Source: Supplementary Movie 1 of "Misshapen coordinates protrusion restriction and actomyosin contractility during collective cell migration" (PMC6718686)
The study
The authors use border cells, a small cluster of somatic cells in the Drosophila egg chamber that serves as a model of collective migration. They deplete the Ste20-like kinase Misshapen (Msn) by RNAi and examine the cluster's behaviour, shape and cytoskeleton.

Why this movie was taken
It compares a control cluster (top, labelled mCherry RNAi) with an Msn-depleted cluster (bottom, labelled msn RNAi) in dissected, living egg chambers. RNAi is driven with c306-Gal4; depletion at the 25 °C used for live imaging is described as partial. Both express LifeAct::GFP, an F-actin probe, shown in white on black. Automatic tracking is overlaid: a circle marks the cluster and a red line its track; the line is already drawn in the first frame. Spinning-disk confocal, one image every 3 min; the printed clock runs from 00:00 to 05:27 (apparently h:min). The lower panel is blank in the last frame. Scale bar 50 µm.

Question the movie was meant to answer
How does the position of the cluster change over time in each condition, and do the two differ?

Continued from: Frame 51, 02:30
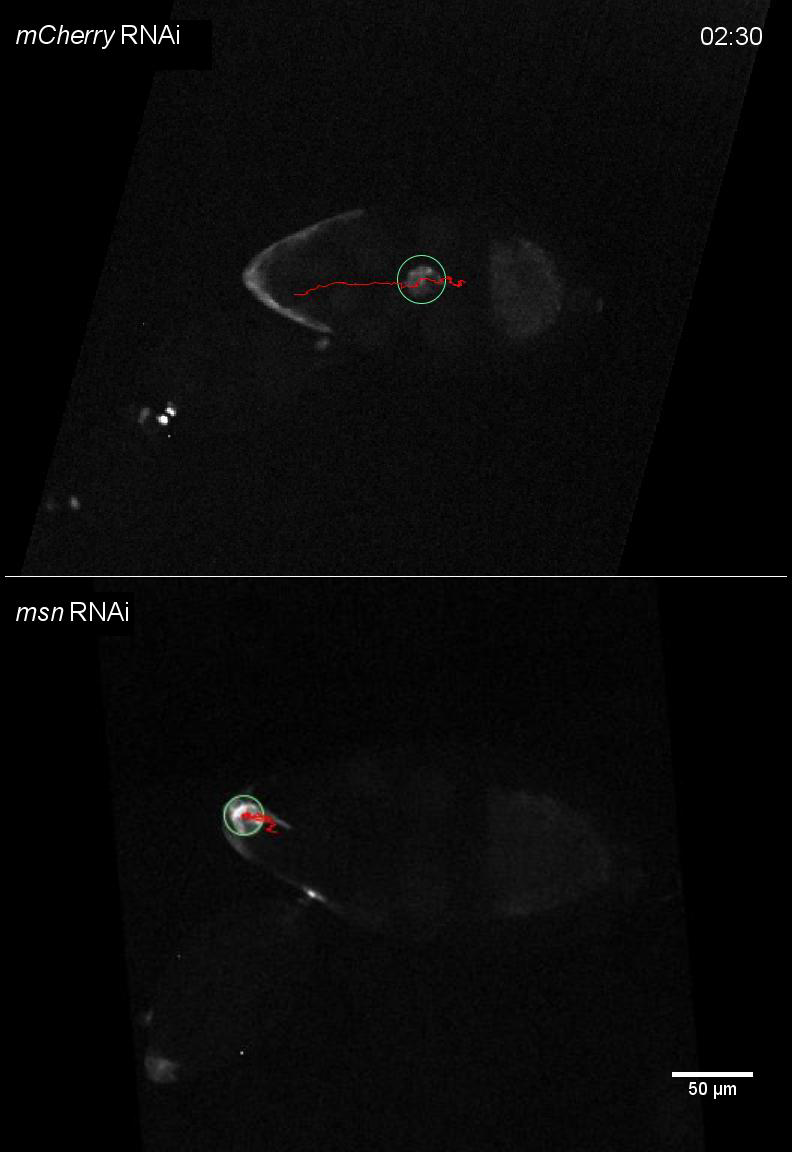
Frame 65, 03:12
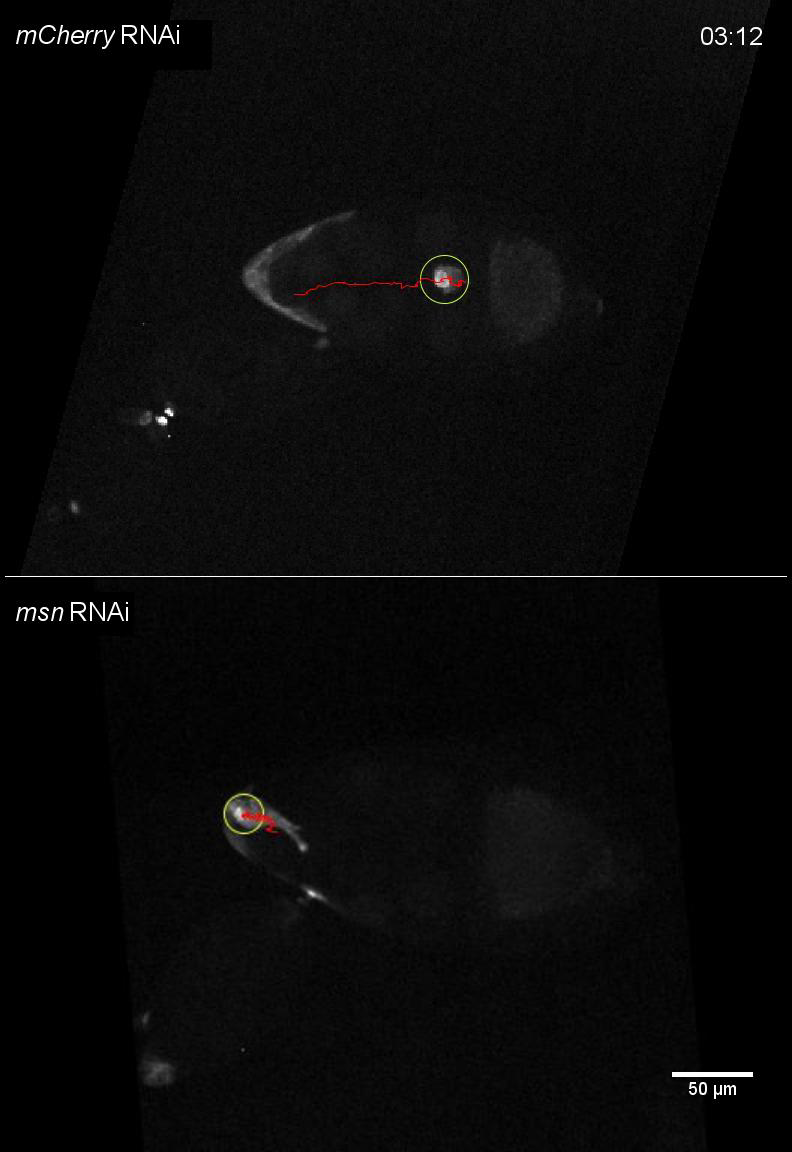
The control cluster resumes its migration, gaining about 14 µm toward the oocyte in 42 minutes: an early step of about 6 µm by 02:36, then a creep at roughly 0.2 µm/min. Its LifeAct strengthens mainly after that step, from about 02:42, as several bright patches rather than one lasting front. By 03:12 the strongest signal lies toward the rear half. This recovery rules out bleaching as the main cause of the earlier dimming, and the shifting actin with slow progress supports the tumbling phase, although focus may contribute.

The Msn-depleted cells extend without migrating. Their process lengthens by about 15 µm, reaching some 30 µm beyond a body that stays at the anterior tip. It also thickens, forks at its end around 02:57 and keeps a side prong at 03:06 before finishing with a single bright tip, while LifeAct in the body weakens, suggesting that F-actin or cell material is moving into it. Outgrowth is clearly not the block; failed release, or unrestrained protrusion without matching contraction, now fits better.

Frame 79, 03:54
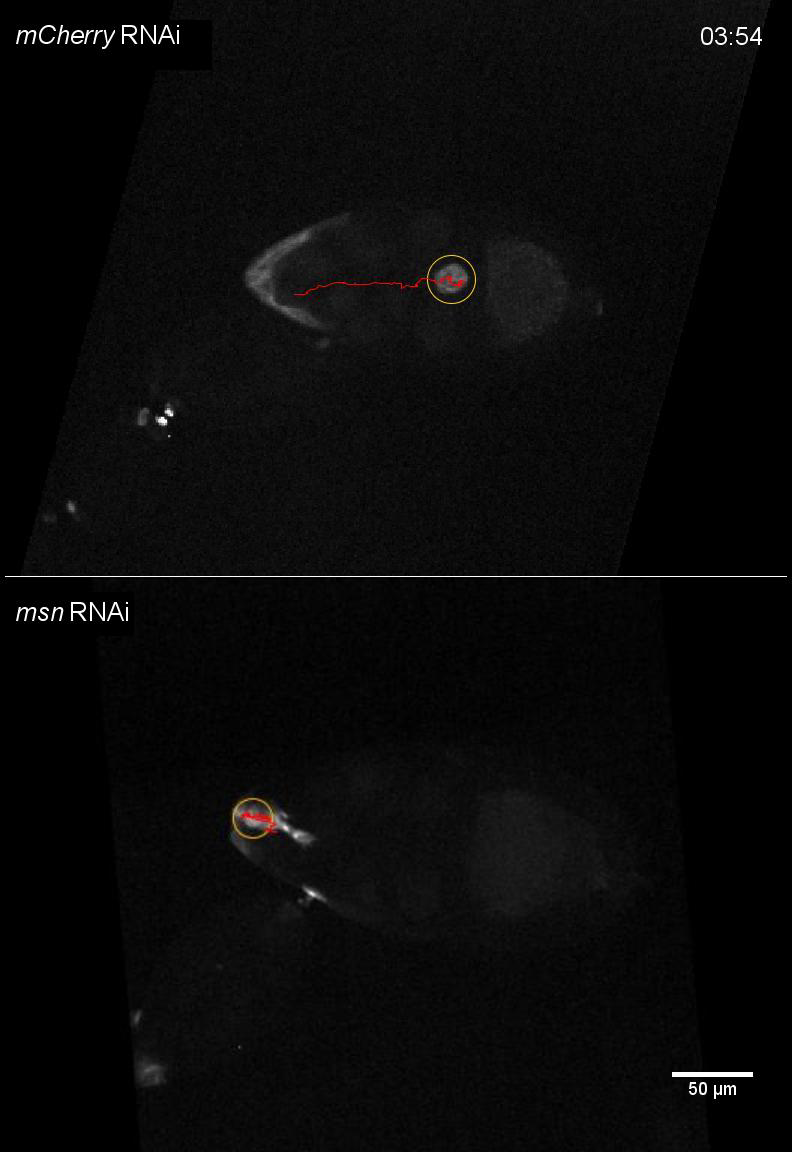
The control cluster has almost stopped part-way between the nurse cells and the oocyte. It gains about 4 µm by 03:18, then holds position for over half an hour, short of the oocyte. Its actin keeps remodelling: rearward patches give way to shifting spots and arcs, then a dimmer, more even mesh around a rounded group. Without a lasting front, cells probably exchange places and pull in different directions, as expected of the tumbling phase.

In the Msn-depleted cluster, the process stops lengthening and changes shape. Its end flares around 03:33, then the shaft swings several micrometres sideways and becomes brighter and irregular, with a strong F-actin node near its middle by 03:54. This could be local contraction or squeezing between nurse cells. The body moves about 6 µm toward the oocyte, but the anterior epithelium around it moves inward by 3–6 µm, so little real advance remains. The front of the oocyte comes forward by about 7 µm and its rear by about 3 µm, so the whole chamber is beginning to deform or shift around the cells. Outgrowth is therefore not endless; a tether or ineffective pulling still fits.

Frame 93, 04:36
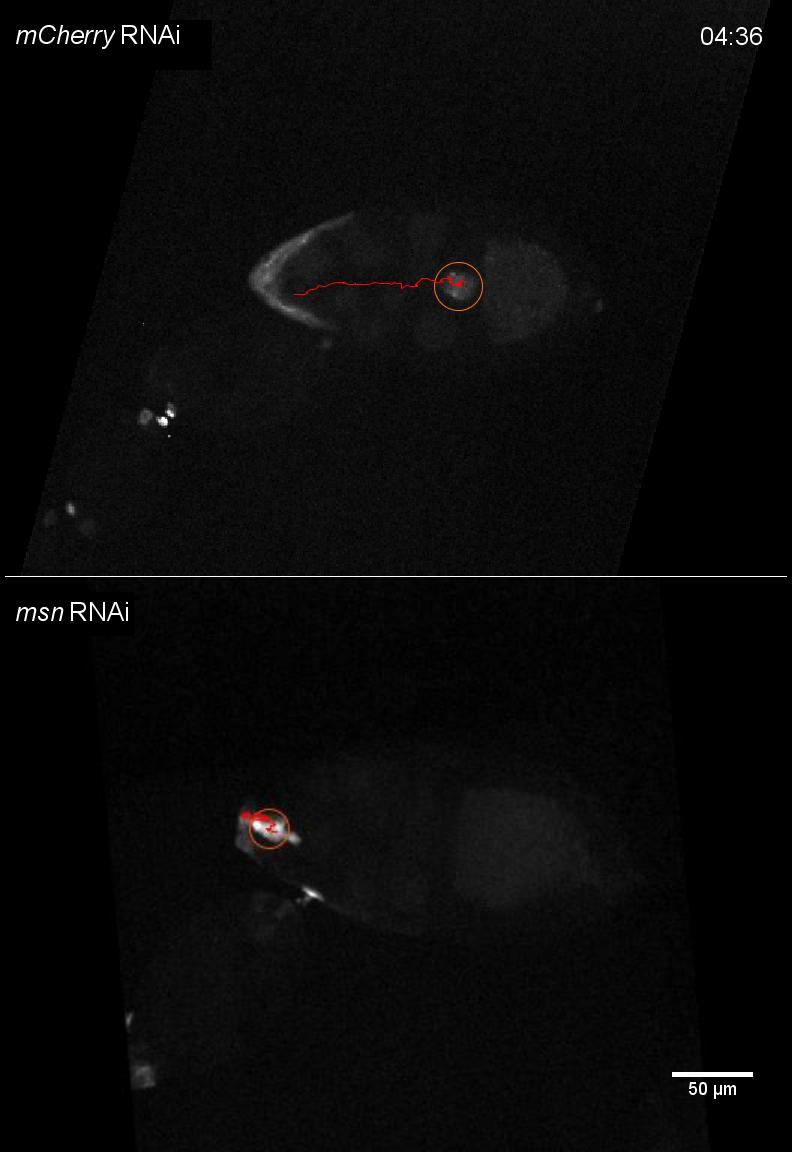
The Msn-depleted cells now pull in their long process instead of using it to travel. Its tip retracts gradually by about 8 µm, while F-actin concentrates in a compact mass at its base, leaving a short stub toward the oocyte. The tracked centre shifts roughly 9 µm forward between 04:00 and 04:09, then hardly moves, so this is mostly signal and cell material gathering just ahead of the anterior tip, not sustained migration. Actomyosin contraction is a likely cause, which weakens the idea that these cells simply cannot contract. Weaker signal still spans the gap to the anterior epithelium, so partial release is possible but a tether remains plausible. The front of their oocyte moves about 8 µm anteriorly, but its rear moves about 7 µm the same way while the anterior tip comes inward, so the chamber is shifting or deforming rather than the oocyte mainly growing toward the cluster.

The control cluster creeps only a few micrometres toward the oocyte, with a similar sideways drift, and stays short of it. Its LifeAct becomes dimmer and patchier without a lasting front, consistent with slow tumbling, though focus may contribute.

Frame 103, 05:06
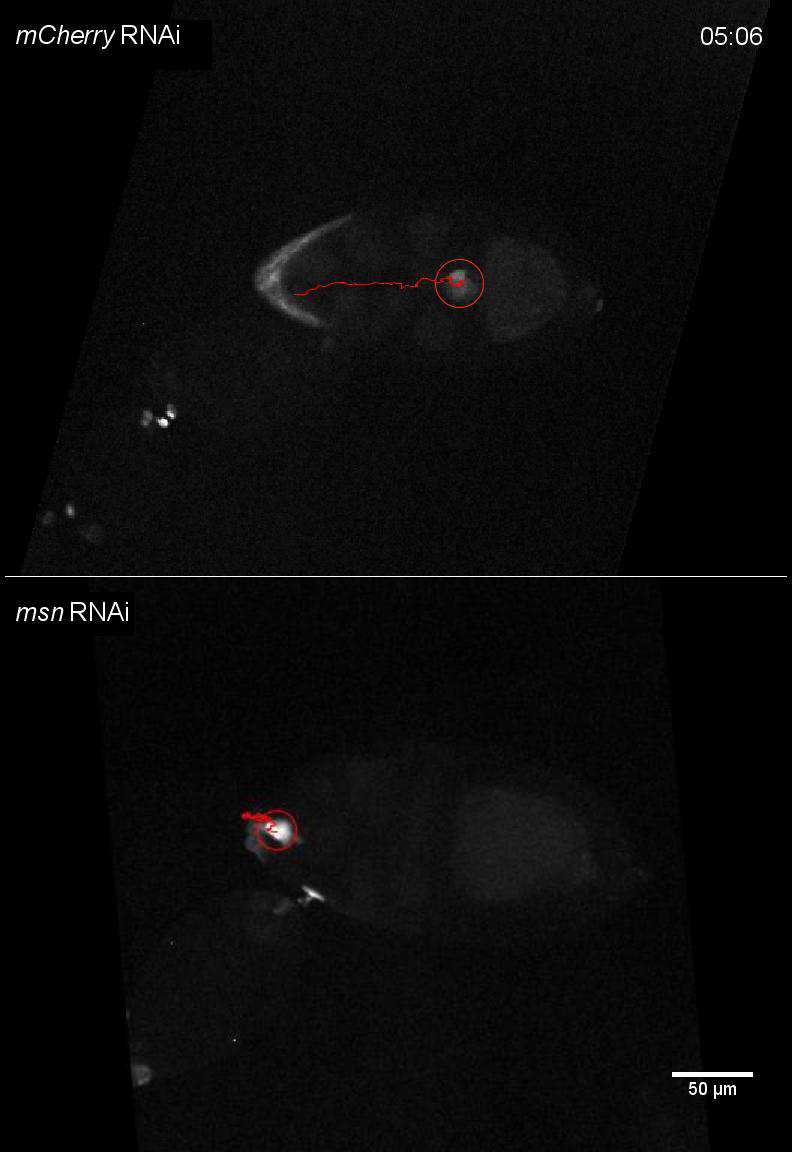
The Msn-depleted cells finish drawing themselves in rather than setting off. The stub toward the oocyte fades to a faint point, while the elongated LifeAct mass rounds into a bright, compact body. This is probably continued actomyosin contraction, with actin or cell material folding back into the body. The body's centre moves about 4 µm toward the oocyte, but the anterior tip moves about as far, so the cells gain no ground. That shared movement fits a cluster still joined to the epithelium, perhaps dragging it inward, although the whole end of the egg chamber could simply be shifting. The front of the oocyte hardly moves now, so its earlier anterior displacement has not continued.

The control cluster is stalled just short of the oocyte, its centre shifting only 1–2 µm. Its LifeAct brightens and dims, then gathers into a compact patch, without a lasting front on the oocyte-facing side. The cells remain active but make no headway, as a slow tumbling group would.

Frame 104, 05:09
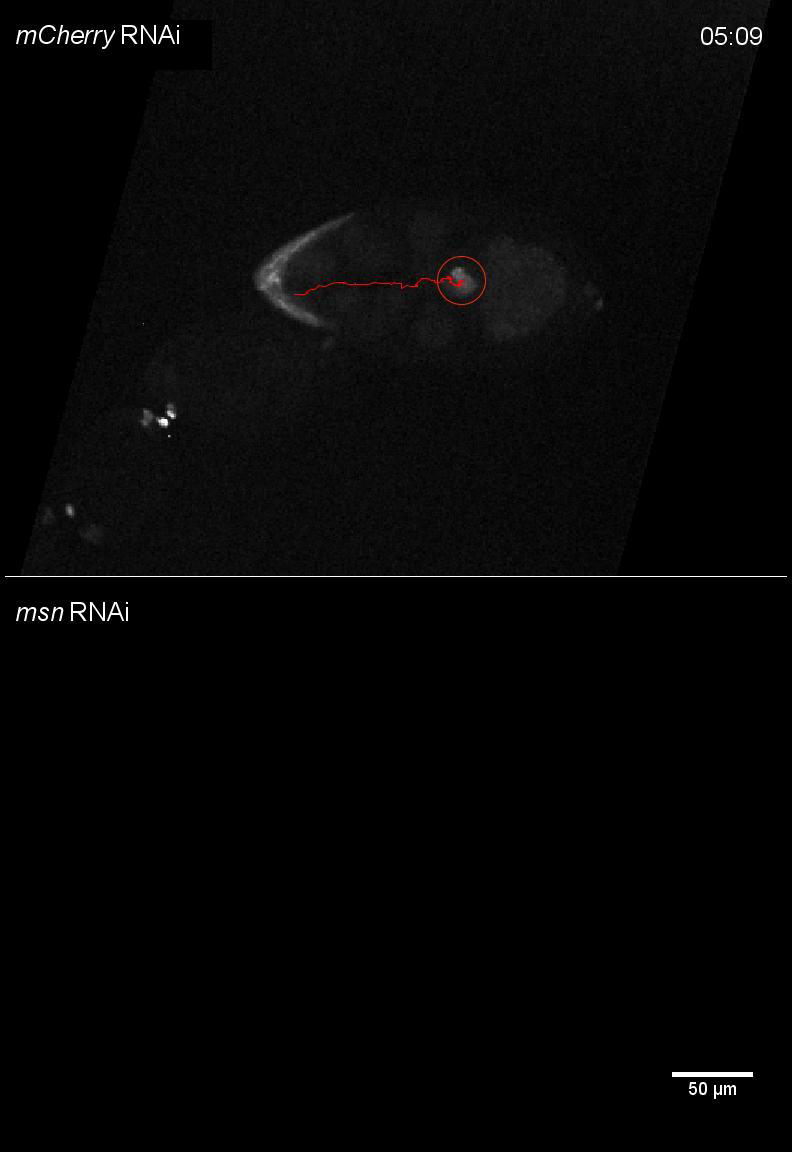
The control cluster stays stalled just short of the oocyte. Its centre shifts by only about 1–2 µm, within its recent jitter, while the LifeAct patch spreads slightly into an oblique, uneven body with no clear leading protrusion. Border cells are probably still remodelling their cortical actin without a shared front, although one three-minute step cannot separate this from slight rotation or focus change.

The Msn-depleted recording has ended, so its blank panel says nothing about the cells' fate. When last seen, at 05:06, they were alive enough to have recently remodelled their actin and were still beside the anterior epithelium. Over about five hours the control cluster covered roughly 100 µm, whereas the Msn-depleted track spans only about 20 µm, partly from signal redistribution and movement of the tip itself. In this pair, Msn depletion therefore spares protrusion and retraction but not productive migration; failed release remains likely, yet unproven.

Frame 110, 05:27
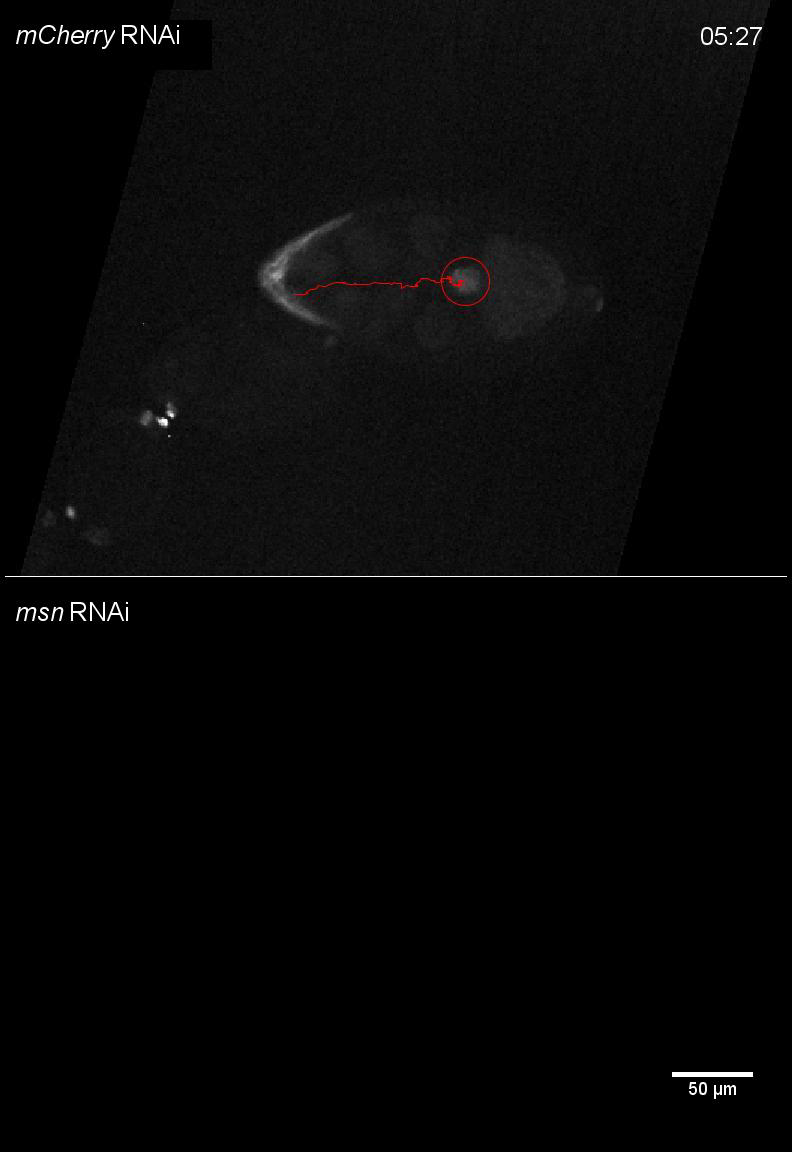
The control border cells end the recording almost at the oocyte, creeping rather than migrating. Their centre shifts about 3 µm toward it in 18 minutes, but the anterior epithelium moves nearly as far the same way, so most of this could be deformation of the egg chamber rather than active travel. The oocyte's front edge stays put, leaving only a few micrometres between it and the cluster; whether the cells have touched it is not resolved.

The uneven LifeAct patch breaks into weak spots around 05:18–05:21, then becomes a dimmer, rounder, more uniform body with no visible leading protrusion. The cells have probably spread their F-actin around the group as they tumble, or are settling near the oocyte. The anterior epithelium and the oocyte keep their brightness, so bleaching is an unlikely cause, although a small rotation or focus change within the cluster may contribute.

The control therefore nearly completes its journey, fast early and slow late. The Msn-depleted panel adds nothing new.

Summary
Border cells leave the anterior follicular epithelium and carry polar cells between nurse cells to the oocyte, which requires coordinated protrusion, grip and contraction. The control cluster had a thin extension toward the oocyte from the first frame. It was clearly migrating by 00:30, moving in bursts with strong cortical LifeAct, and had covered about 37 µm by 01:12 and 76 µm by 02:27. It paused around 02:09–02:30 as its front actin dimmed, then advanced more slowly with shifting actin patches. By 05:27 it had travelled roughly 100 µm and lay within a few micrometres of the oocyte, though contact was not resolved.

The Msn-depleted cluster protruded briefly in the first 20 minutes, with a two-pronged front and then a thin spike, but had withdrawn this and rounded up against the anterior epithelium by 00:30. Its cells extended a second, F-actin-rich process, clear from 02:15 and reaching about 30 µm beyond the body at 03:12, then drew it in by 05:06 and became compact again. Actin remodelling, extension and retraction therefore continued without productive migration. Failed release from the epithelium, weak grip or poor coordination could explain this; the movie does not separate them.

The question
The two clusters clearly differ. The control moves toward the oocyte with pauses, as 00:00, 01:12, 02:27 and 04:36 show, and nearly reaches it by 05:27. It averages about 0.5 µm/min until 02:27, then about 0.15 µm/min. The Msn-depleted cluster remains near the anterior tip at 01:12, 02:27 and 04:36. Its tracked centre shifts back, then forward, within about 20 µm, and at 05:06 lies no farther from the tip than at 00:00. The movie answers clearly for this pair, but only partly for the conditions: it shows one cluster each, depletion is partial, and the Msn recording was last seen at 05:06. The chambers are also not the same age: the oocyte is about 80 µm long in the Msn-depleted chamber and 40 µm in the control at the start. Wild-type clusters mostly detach at oocyte lengths of 50–70 µm (PMC9519887), so the Msn-depleted cluster is probably late, not merely filmed too early.

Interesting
1. Msn-depleted cells extend and withdraw protrusions twice, the second lasting over an hour, while the body stays put. Protrusion may be uncoupled from release or traction. The extensions are clear; the cause is uncertain. In the study's Supplementary Movie 2, another Msn-depleted cluster stays joined to the epithelium by a stretched, actin-rich tail while putting out several protrusions, which makes failed release more likely here. Membrane, E-cadherin and myosin markers, with laser cutting behind the cluster, would test for a tether.

2. The control slows as it loses a lasting actin front, while anterior epithelial LifeAct stays bright. This probably reflects a switch to tumbling, with moderate confidence because focus may contribute; in other work clusters also gain little forward speed while rotating (PMC5382290). Nuclear tracking in three dimensions would reveal cell exchange, and a Rac sensor would show whether the front is lost.

3. The chambers themselves deform. Both anterior tips shift outward early and inward late; the control tip moves without a cluster attached, so the matching movement in the Msn-depleted chamber need not mean dragging. The control oocyte's front advances mainly in the first two hours, probably by growth, slightly shortening the route. The Msn-depleted chamber's oocyte shifts anteriorly at both ends between about 03:20 and 04:40, which points to displacement more than growth. Membrane and nurse-cell markers would let migration be measured relative to tissue deformation.

